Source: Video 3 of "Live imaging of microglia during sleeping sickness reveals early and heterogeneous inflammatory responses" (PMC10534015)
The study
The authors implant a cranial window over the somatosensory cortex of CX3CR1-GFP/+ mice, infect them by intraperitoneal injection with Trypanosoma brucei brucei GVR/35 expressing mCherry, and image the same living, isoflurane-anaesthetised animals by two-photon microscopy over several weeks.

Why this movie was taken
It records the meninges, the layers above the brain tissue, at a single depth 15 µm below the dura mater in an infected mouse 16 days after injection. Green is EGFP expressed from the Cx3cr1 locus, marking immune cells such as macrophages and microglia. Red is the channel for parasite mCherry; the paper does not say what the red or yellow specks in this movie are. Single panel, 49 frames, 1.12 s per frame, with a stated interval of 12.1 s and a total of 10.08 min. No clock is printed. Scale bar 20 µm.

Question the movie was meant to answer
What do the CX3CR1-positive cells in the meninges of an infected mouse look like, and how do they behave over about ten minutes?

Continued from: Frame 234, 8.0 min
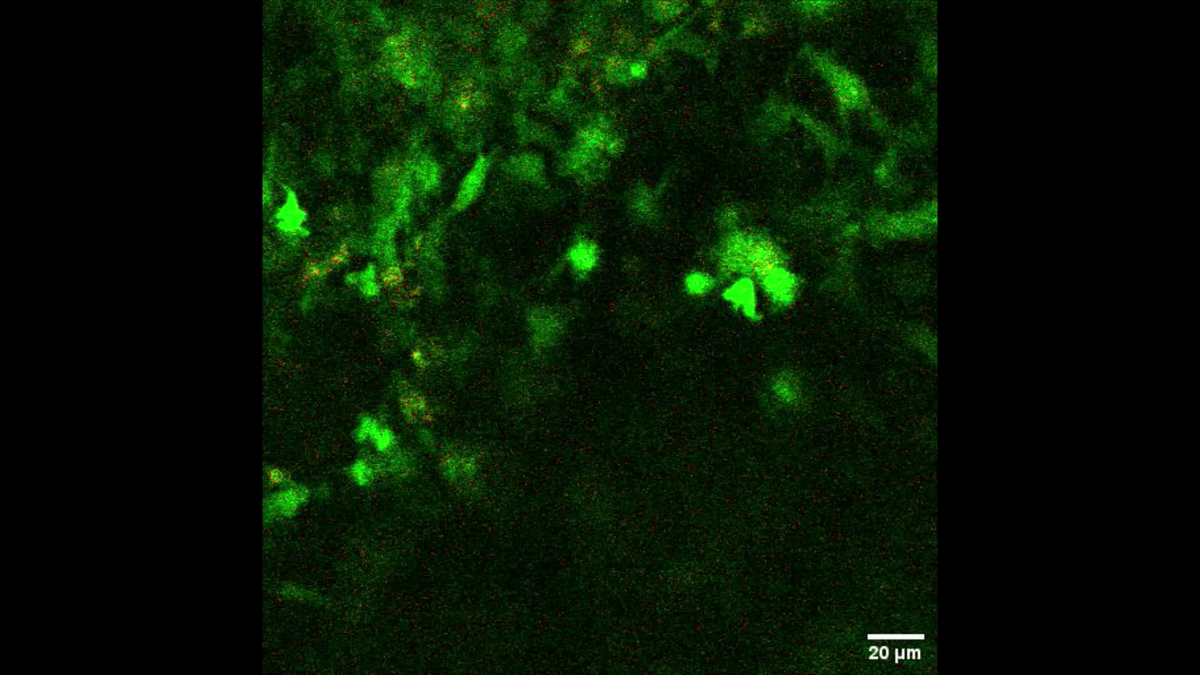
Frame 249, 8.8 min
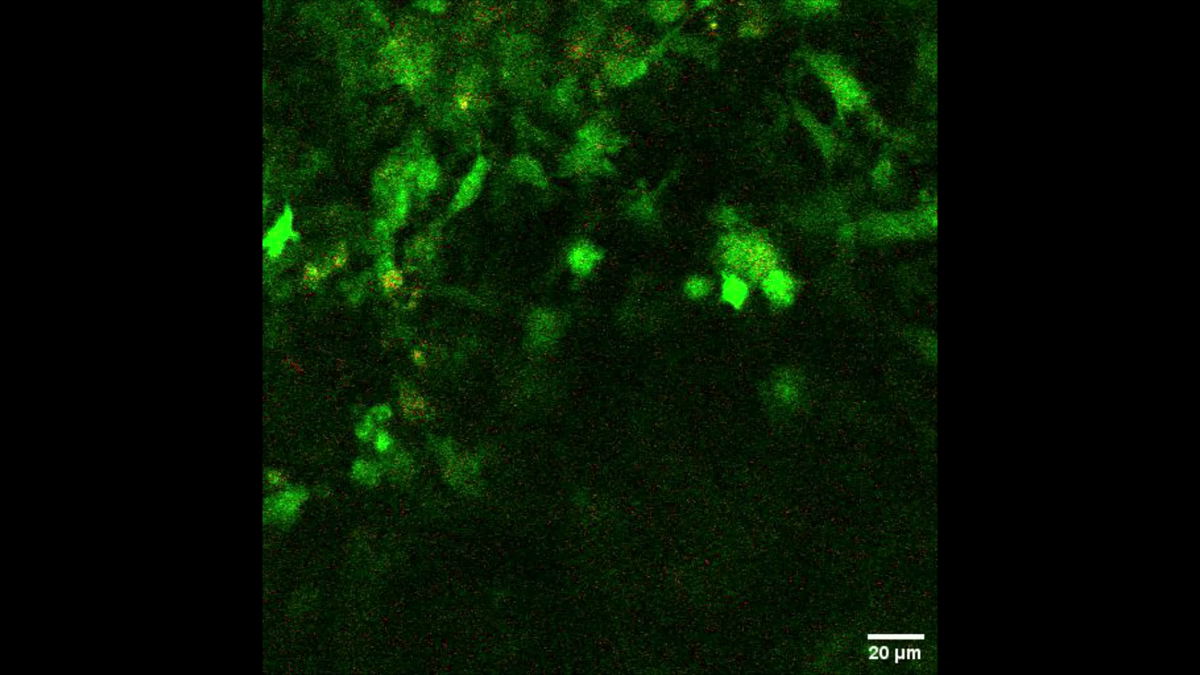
The left crawler is probably leaving the imaged depth. From 8.2–8.4 min it stretches away from the adjacent specks, then fades to almost nothing by 8.8 min while those specks stay put, with no sign that it carried any off. A slow depth change or tilt of the tissue probably contributes: the ragged cell, its faint neighbours and the specks beside them also dim, while the large stretched cell at upper right brightens.

The cell at the left edge keeps migrating, now elongated and shifted about 8 µm toward the field's edge, which cuts off its front. This carries it past the specks rather than onto them. The ragged cell opens its upper lobes into thin rims around small unlabelled gaps from about 8.4 min. These may be curled ruffles or cups taking up fluid, or vacuoles, or folds brought into view by the depth change. In the cluster, the lower middle cell withdraws its point and becomes compact.

The EGFP-negative parasite-channel object below the left specks is in focus from 8.2 min and stays within a few micrometres, changing from compact to elongated. A trypanosome wriggling in place is plausible; no EGFP-positive cell contacts it.

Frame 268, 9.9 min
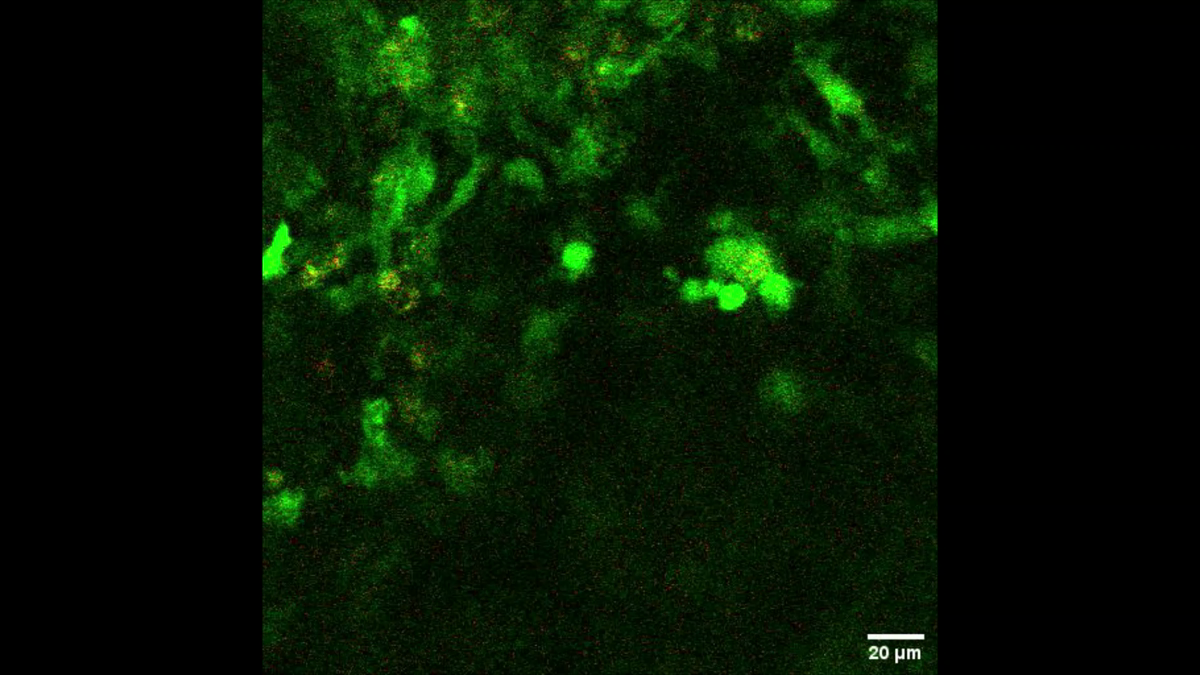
The cell at the left edge turns again, crawling along the edge rather than out of the field. It sprouts a side lobe by about 9.0 min, which curls around a small unlabelled gap at 9.2 min and is then taken back. The cell keeps a broad front and tapering rear and advances roughly 7 µm, drawing level with the stationary specks without visibly touching them. The ragged cell narrows its thin rims into one column above a spread, dimming base, with no parasite-channel signal visible in the gaps. This favours ruffling, though fluid uptake remains possible.

In the cluster, the lower middle cell rounds up and shifts a few micrometres toward its left neighbour, while a small EGFP-positive knob fills the gap between them, probably a short protrusion restoring contact. The central cell also becomes rounder.

Below the compact stationary speck, a loop of granules about 10 µm wide, traceable since early on, keeps its arrangement. It may mark granules around the unlabelled nucleus of a phagocyte, supporting ingested material or autofluorescence. The EGFP-negative object alternates between elongated and compact, then moves about 8–10 µm after 9.2 min. It therefore fits a motile trypanosome, no longer wriggling in place, and no EGFP-positive cell pursues it.

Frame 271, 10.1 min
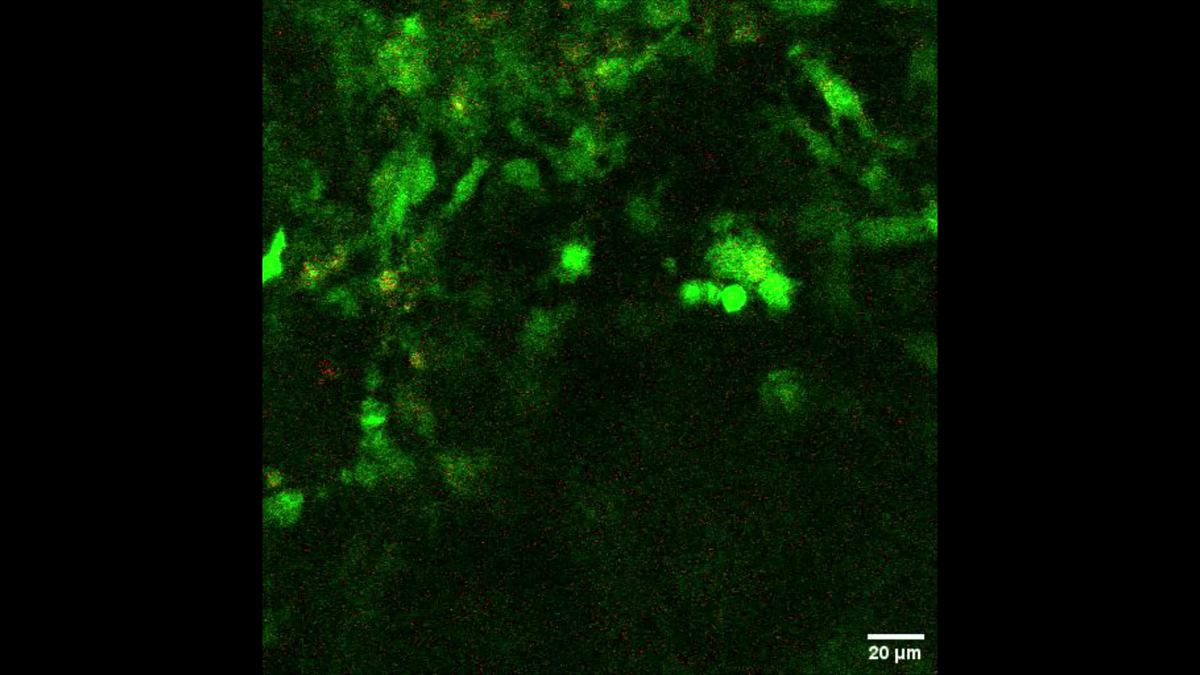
The ragged cell is still remodelling as the movie ends. Its upper column draws into a compact bead with a bright lower band, and the faint knob about 10 µm above it sharpens. Contracting ruffles could do this, but so could a further small depth change, since the base of this cell and the specks beside it have been dimming for minutes. The 10.0-min image repeats 9.9 min, so it does not show a pause.

The left-edge cell narrows slightly and does not touch the specks. It and the EGFP-negative object shift by only 1–3 µm, about as much as the whole tissue does in this step, so neither has clearly moved. The spindle cell's thin lower tail, fading since about 9 min, is nearly gone, by retraction or loss of focus. The compact cluster holds together. The compact stationary speck and most of the granule loop below it remain, so they still fit granules inside a settled phagocyte. No EGFP-positive cell contacts the EGFP-negative object.

Overall, the EGFP-positive cells range from anchored and probing to amoeboid and repeatedly turning, without demonstrated pursuit or uptake. Without an uninfected comparison, this movie cannot attribute their behaviour to infection.

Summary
The meninges hold EGFP-positive immune cells that switch between anchoring, probing and crawling, probably by pushing actin-rich fronts and contracting their rears. Most stay put. The compact cluster persists from 0.0 to 10.1 min, although its lower middle cell repeatedly extends and withdraws short arms from 0.8 min on, and the central round cell puts out and loses processes on different sides.

About eight tracks show travel, some possibly of one cell re-entering. The left crawler advances about 8 µm by 1.3 min, settles beside stationary parasite-channel specks from about 3.4 min, and fades by 8.8 min. The fastest cell emerges beside a stationary star-shaped cell at about 1.5–2.1 min, touches that cell's process in passing, splits into lobes at 3.4 min, averages about 15 µm/min from 2.1 to 5.3 min, and is gone by 5.9 min. The left-edge cell, clear from 4.6 min, turns repeatedly until the end. Other crawlers cross the top and right margins. The ragged cell remodels in place, while a slow depth change dims its base.

An EGFP-negative parasite-channel object wanders from 0.6 to about 6.3 min and another from about 8.0 min, probably trypanosomes. No pursuit or uptake is demonstrated.

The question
The movie answers this partly. The EGFP-positive cells are round, spindle-shaped, lobed or broad and faint, and none shows a finely branched microglial arbor (0.0, 3.4 and 6.3 min). Most remain anchored while changing shape, and a minority crawl in an amoeboid way. Comparing 0.0 with 3.4 min shows the left crawler's advance, 2.1–5.3 min the fast cell's run, and 6.3, 8.0 and 10.1 min the left-edge cell's turns.

One optical plane cannot separate true disappearance from movement in depth, and does not show whether these cells lie in the dura or the leptomeninges. EGFP does not distinguish resident macrophages from recruited monocytes or other CX3CR1-expressing leukocytes, and without an uninfected control the behaviour cannot be attributed to infection.

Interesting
Motility differs sharply among cells sharing one reporter. Crawlers may be recruited monocytes and anchored cells resident macrophages, but one cell could also switch states, as the left crawler's pauses suggest. Speed alone does not identify them: meningeal T cells in infected mice average about 12 µm/min (PMC4400075), and some T cells may also express CX3CR1. Adding a CCR2 reporter, CD206 or T-cell labelling, or fate mapping, with uninfected controls, would test this.

The ragged cell opens thin rims around unlabelled gaps (8.4–8.8 min), then narrows them by 9.9 min. This could be ruffling with macropinocytosis, simply blebbing, or folds passing through the plane as depth shifts; my confidence is low. Fluorescent dextran in the cerebrospinal fluid and fast z-stacks could show whether fluid is taken up.

Parasite-channel signals fall into three classes. Wandering objects with almost no EGFP-channel signal match the objects in the authors' own parasite movie, and are most likely trypanosomes that nearby cells ignore. Stationary specks, with signal in both channels, may be ingested material or autofluorescent granules; in CX3CR1-GFP microglia, lysosomal granules emit at similar wavelengths (PMC8973892). A third kind moves through the cell-poor tissue (2.9–7.8 min) but has signal in both channels, so it could be a parasite or a cell carrying granules. The distinction is fairly secure, the identities less so. Spectral or lifetime imaging, mice infected with unlabelled parasites, and faster volumetric tracking would separate these.

